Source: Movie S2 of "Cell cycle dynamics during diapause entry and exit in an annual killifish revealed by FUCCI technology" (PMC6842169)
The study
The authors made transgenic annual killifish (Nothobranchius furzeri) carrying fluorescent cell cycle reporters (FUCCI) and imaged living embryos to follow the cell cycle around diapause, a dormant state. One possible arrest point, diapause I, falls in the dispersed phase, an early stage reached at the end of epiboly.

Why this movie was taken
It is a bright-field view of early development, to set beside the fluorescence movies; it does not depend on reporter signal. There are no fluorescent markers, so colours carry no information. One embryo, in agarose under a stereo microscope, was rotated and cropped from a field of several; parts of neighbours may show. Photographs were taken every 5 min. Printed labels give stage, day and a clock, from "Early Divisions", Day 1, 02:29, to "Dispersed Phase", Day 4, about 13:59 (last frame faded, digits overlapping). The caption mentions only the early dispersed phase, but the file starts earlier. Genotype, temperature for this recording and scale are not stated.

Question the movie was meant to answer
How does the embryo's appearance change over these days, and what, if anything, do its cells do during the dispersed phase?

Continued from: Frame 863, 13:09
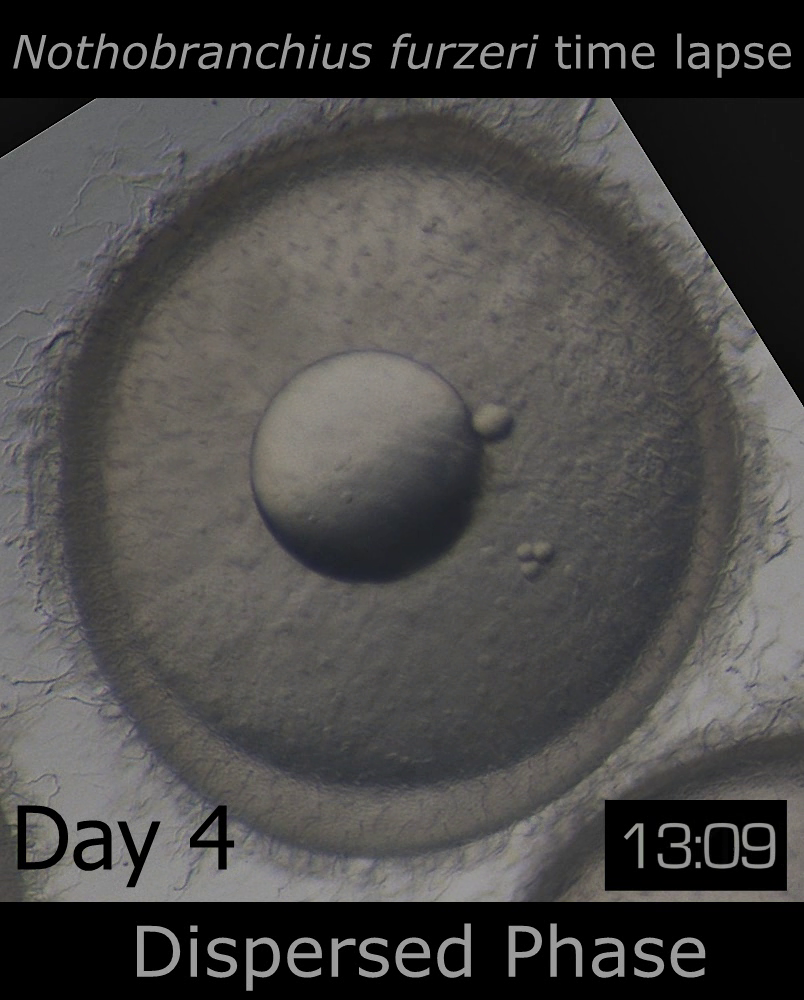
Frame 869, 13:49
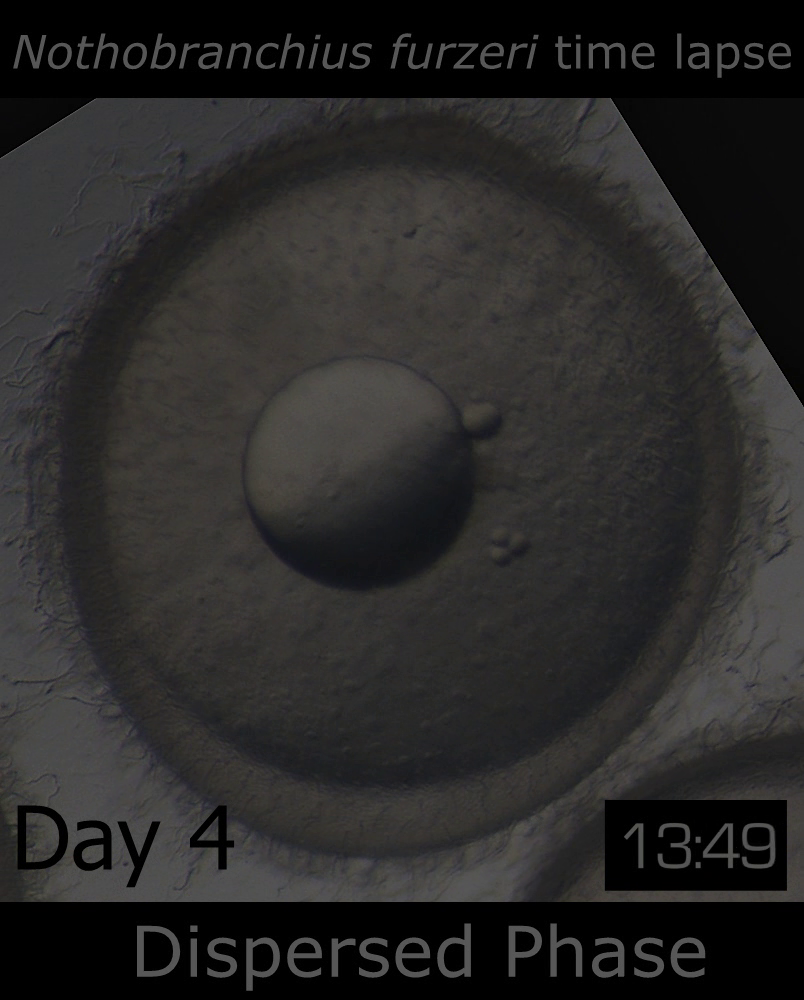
The embryo ends the movie in the dispersed phase, still with no aggregate or axis, while its yolk contents keep moving. The small cluster moves sideways toward the largest droplet by about a tenth of that droplet's diameter and slightly animalward, turning back by roughly 20° from its earlier turn. The largest droplet moves the same way sideways, but only about a third as far, and slightly vegetally. A rigid turn of the egg would not move the two in opposite directions along the animal-vegetal axis; local yolk flow probably contributes.

The dark body near the animal pole first steps the other way, then swings back past its starting point. This zigzag beside fixed chorion marks suggests it is moving independently, so it neither supports nor excludes some egg rolling. The isolated droplet creeps slightly farther along the largest one's rim, still unfused after more than two hours of contact.

The embryo is therefore mechanically active while dispersed. Contractions of its outer layers could drive the yolk, but none is visible, and fading now hides most cells, so division and diapause I arrest remain undecided.

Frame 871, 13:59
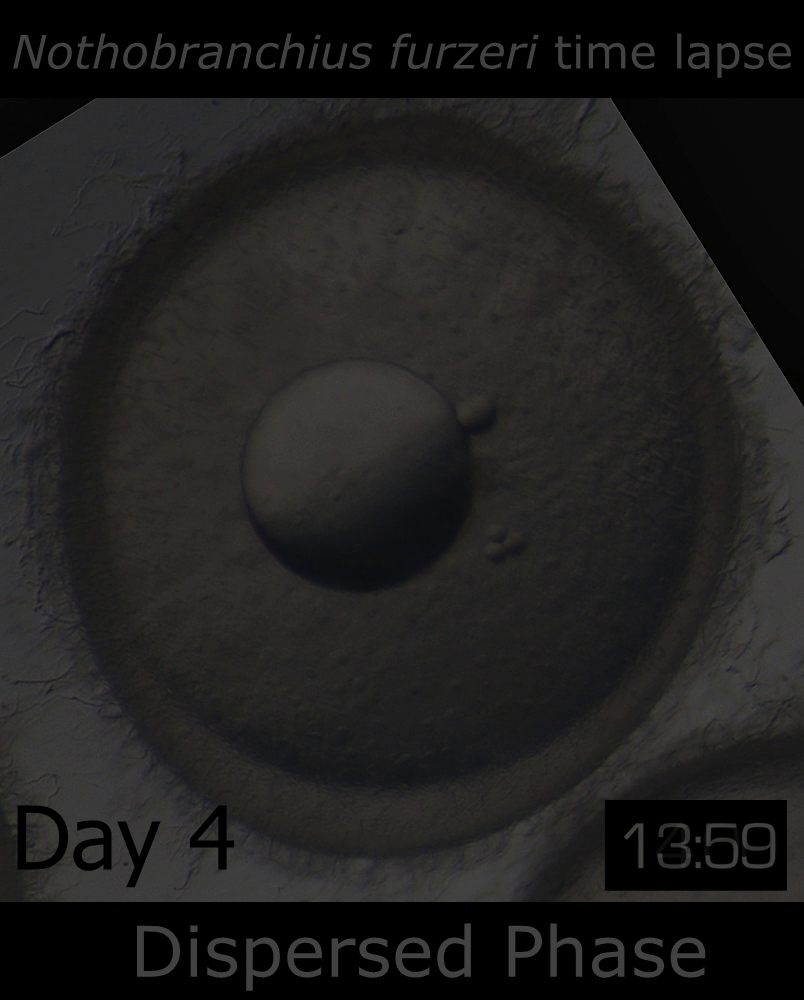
The embryo ends the recording still dispersed, with no aggregate or axis, and its contents still shifting. The dark body near the animal pole moves sideways by about 5% of the largest droplet's diameter, with fixed chorion marks beside it. The isolated droplet keeps its place against the largest droplet's rim, still unfused, while the largest itself barely creeps vegetally and sideways. The small cluster continues sideways toward the largest. Local yolk flow probably continues; a very small turn of the embryo cannot be excluded over so short a step, but the dark body's independent path makes it poor evidence for one. Contractions of the outer layers could drive the flow, but none is visible.

The fade hides most surface bumps, so these last frames say nothing about cells. Overall, the movie shows a dispersed embryo that is mechanically active and whose probable deep cells shift past one another. Whether they divide or have arrested in diapause I needs the FUCCI signal.

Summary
The embryo first subdivides a cap of cytoplasm, then spreads those cells over an undivided yolk and scatters them. On Day 1 the smooth blastodisc (02:29) splits into two blastomeres by 03:49, becomes a mound of many smaller cells by 12:00 through rounds roughly one and a half to two hours apart, and flattens into a thin cap by 22:00. On Day 2 the blastoderm margin becomes traceable by 09:24 and lies two-fifths of the way down the yolk by 12:34 and just past halfway by 23:10, with probable deep cells spreading out behind it. On Day 3 it reaches about 85% by 10:24 and slips past the vegetal outline by about 13:00; closure is out of sight. In other teleosts, the enveloping and yolk syncytial layers drive epiboly; neither is resolved here. Moving cells cover the visible yolk by Day 3, 14:00. Until Day 4, 13:59, no aggregate or axis forms. Meanwhile lipid droplets coalesce, leaving one dominant droplet and a few small ones.

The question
The movie answers much of this. It shows the embryo's changing form: cleavage (Day 1, 02:29 to 12:00), flattening (22:00), epiboly (Day 2, 12:34 to Day 3, about 13:00), then scattered, probable deep cells. During the dispersed phase those cells are not still. Once the fixed chorion speckle is set aside, over half can be matched across 10 min, and neighbours shift relative to one another by about twice the apparent shift of fixed marks. Two of them close from about a third to a tenth of the largest droplet's diameter between Day 4, 10:24 and 12:34. So wandering is well supported, although long tracks of most cells are not possible. The yolk below also moves, largely independently of the surface cells, so egg rolling cannot explain it. Division is not shown. Movement does not exclude arrest: earlier FUCCI imaging in this species found dispersed cells in G1 and described them as migrating (PMC4177712). This bright-field movie cannot show cell cycle state.

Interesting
1. The largest droplet swings back and forth throughout dispersion, as on Day 4 from 04:09 to 10:30, while cells near the animal pole drift much less. Contractions of the outer layers could be stirring the yolk. I am confident of the movement, but not of its cause. Tracking surface cells and droplets together, with and without myosin inhibition, would test it.

2. One vegetal flank flattens on Day 3 from about 06:59 to 10:24, close to where the epiboly margin meets the yolk outline, and the yolk is nearly round by about 17:00, after the margin has left view. A contracting margin could squeeze it. The shape change and timing are clear, the cause uncertain. Imaging labelled actin and myosin, then cutting the margin with a laser, would test this.

3. Lipid droplets fuse with nearly conserved volume, as on Day 2 at 12:49, while others touch for hours unfused. Surface films may set the delay, and consolidation could alter how lipid is accessed. Fusion is well supported, any function speculative. Labelling droplet coats, perturbing their proteins and measuring lipid use would test both.

